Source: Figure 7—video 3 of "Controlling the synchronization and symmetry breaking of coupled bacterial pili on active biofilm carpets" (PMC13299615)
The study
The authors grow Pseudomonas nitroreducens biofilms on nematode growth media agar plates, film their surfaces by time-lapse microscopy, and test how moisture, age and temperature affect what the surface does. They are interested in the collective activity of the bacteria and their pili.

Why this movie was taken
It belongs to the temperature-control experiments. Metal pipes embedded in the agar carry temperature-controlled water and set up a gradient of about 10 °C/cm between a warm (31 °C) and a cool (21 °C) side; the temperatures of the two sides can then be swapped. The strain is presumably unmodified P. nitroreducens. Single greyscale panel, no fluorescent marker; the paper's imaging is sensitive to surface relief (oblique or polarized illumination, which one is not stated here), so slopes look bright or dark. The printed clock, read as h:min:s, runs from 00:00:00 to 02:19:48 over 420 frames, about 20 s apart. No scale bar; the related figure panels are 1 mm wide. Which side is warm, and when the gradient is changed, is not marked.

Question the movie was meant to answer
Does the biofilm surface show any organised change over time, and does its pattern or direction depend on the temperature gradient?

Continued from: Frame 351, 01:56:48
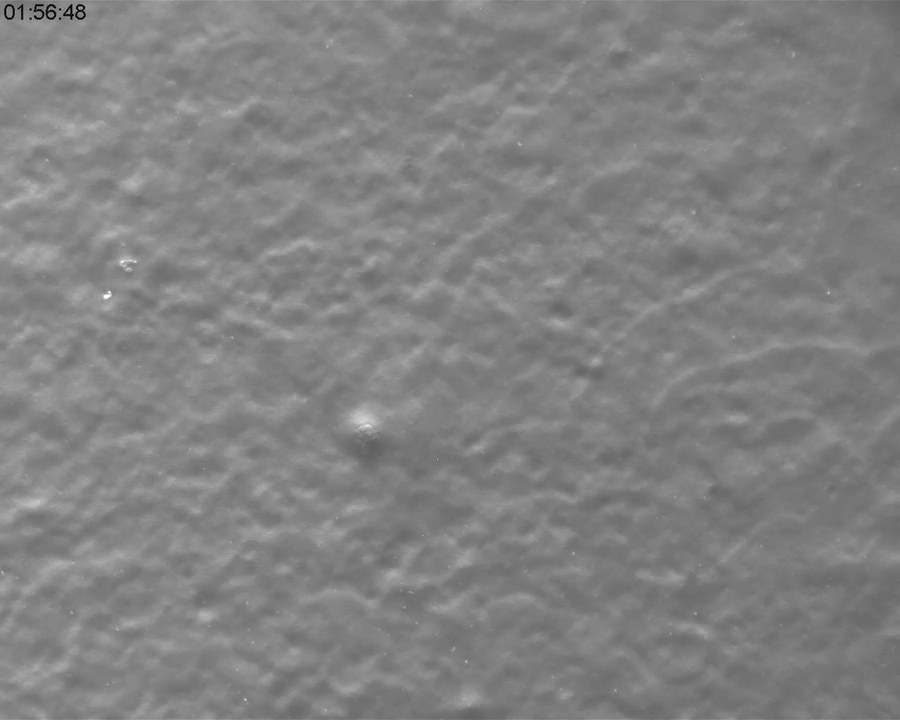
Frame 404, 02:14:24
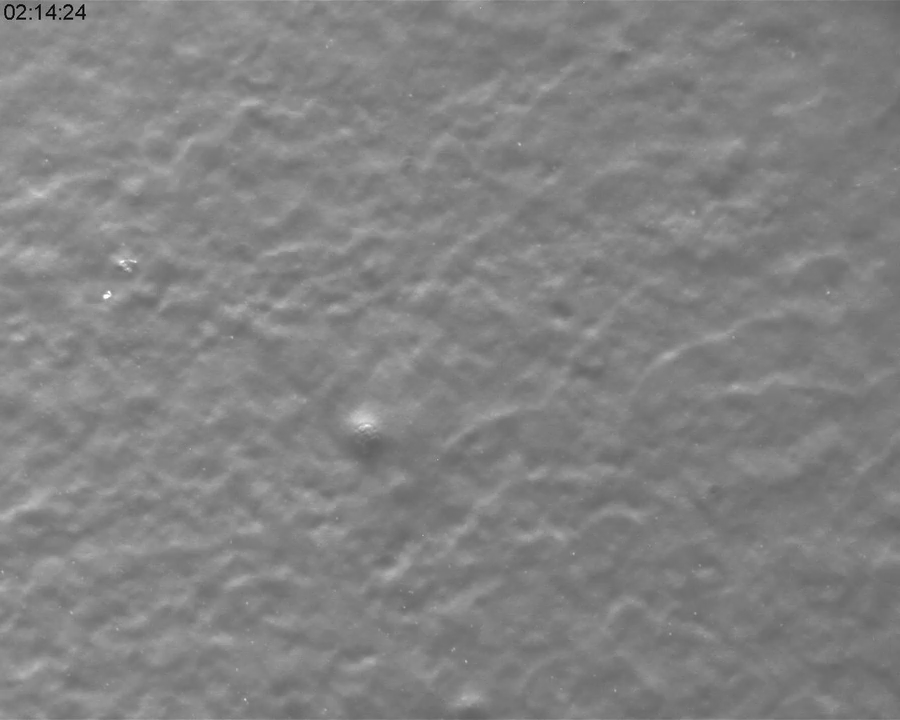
The biofilm keeps up a rhythm of about 3.3 min, while its fronts become more strongly curved and closer together. Beside the dome and near the shaded side, neighbouring arcs now lie about 85-95 µm apart, if the field is 1 mm wide, against 110-135 µm before, and travel toward the lit side at 0.4-0.5 µm/s. Cells near the shaded edge still cycle slightly faster than those near the lit edge, so fronts go on piling up; ageing or drying could add to this.

The curled crests on the dome's shaded side are the tips of small spirals, many of them in facing pairs. In the period from 02:05:24 they come back to nearly the same shape each cycle, because the tip turns round a fixed spot and re-enters cells that have recovered. The larger pair beside the dome does the same, its two ends meeting as a heart around 02:05:48 and 02:09.

The specks on the lit side have become a stronger source: nested rings leave them, about every 3.2 min, a little faster than their neighbours. A pacemaker that runs faster than its surroundings should slowly capture them. The dome and specks stay fixed, so the cells still deform without net transport.

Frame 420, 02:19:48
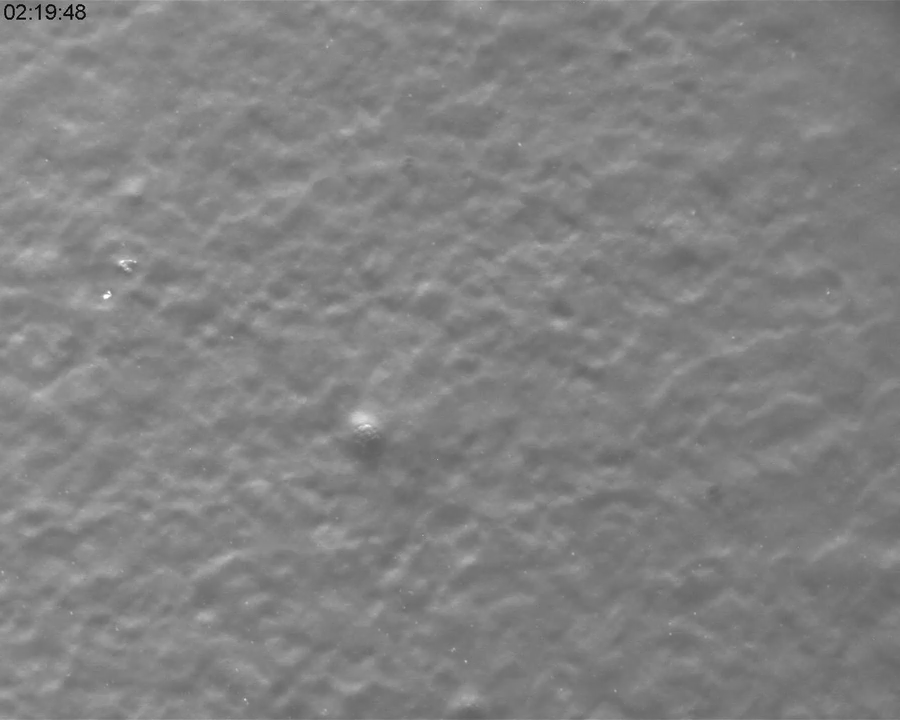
The biofilm ends the movie still oscillating, with each patch repeating its deformation about every 3.4 min. The relief at 02:14:24 returns almost crest for crest at about 02:18:00, and that of 02:15:24 at 02:18:48, while 02:17:00 shows a different arrangement, so these are recurring waves and not stalled ridges.

Three patterns share the field. Along the shaded side, many small spiral tips turn in place, and facing pairs send out arcs that collide. Beside the dome, the large spiral pair sheds continuous fronts that run toward the lit side at about 0.4 µm/s, 80-90 µm apart if the field is 1 mm wide. On the lit side, nested rings leave the bright specks while a broad band between fires in scattered patches.

Such faithful replay suggests that cells recover at a reproducible pace and are triggered by neighbours in a set order; pilus pulling remains the likely motor, though untested here. Compared with the straight fronts of the first 12 min, the overall direction is reversed and the order is broken into local sources. Both changes followed the field-wide arrest, which a temperature swap could have caused, but without a marked gradient or swap time that stays an inference.

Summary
A *P. nitroreducens* biofilm is a dense layer of cells in wet matrix. Here the layer deforms locally, recovers and deforms again while staying in place: fine texture, dome and specks persist. Probably cell groups pull on neighbours through retracting pili or shift matrix liquid, then need minutes to recover; the movie tests neither motor nor trigger.

From 00:00:00 to about 11:48, straight fronts run from the dome's lit side toward its shaded side at 0.4 µm/s, 67-95 µm apart, if the field is 1 mm wide. They then stop everywhere at once, and their furrows flatten in place. After 3 min of quiet, waves restart from the shaded side and run the opposite way to the end. At first they cross in 4 min every 7-8 min; later they crowd and slow. A pair of oppositely turning spirals forms beside the dome and persists. From about 01:30 the rhythm quickens from 5-6 to 3.4 min. By 02:19:48 small spirals fill the shaded side and rings leave the bright specks.

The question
The first part is answered: the surface changes in an organised way, as travelling waves, spirals and rings. Their direction reversed once, between 11:48 and about 15 min.

Dependence on temperature is supported but not proved. Before the arrest, cells cycled every 2.0 min at the lit edge and 3.2 min at the shaded edge; afterwards, every 7.7 min and 6.3 min. Each time, waves ran from the faster side to the slower. A swap of warm and cool sides explains arrest, reversal and inverted pace together. If warmth quickens the cells, the lit side was warm first. But neither side nor swap is marked, and the field dimmed at the arrest and brightened near 01:30, so moisture may have changed too. Unequal moisture could have the same effect.

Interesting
1. Pace differed by about 60% across the field before the arrest. A gradient of 10 °C/cm gives only about 0.8 °C over that distance, and an ordinary two- to threefold change per 10 °C would give under 10%. Something may amplify it, perhaps water moving from the warm to the cool side. The measured pace is fairly sure, the amplifier a guess. Hold humidity fixed and record surface temperature with the waves.

2. The first wave after the arrest fired in stripes matching the halted furrows; the match was weaker in the second wave and lost by the third. Cells may pause mid-cycle and keep their phase until neighbours pull them into step. The match is sure, the stored phase likely. Repeat with arrests of different lengths and see when the stripes vanish.

3. After the reversal, straight fronts gave way to spirals and to rings centred on fixed specks. Local irregularities may break fronts or set a faster pace, and the study's moisture movie also shows rings and spirals replacing waves. The rings' centre is sure, the cause open. Place inert beads on the surface, swap the sides repeatedly, and count where sources appear.

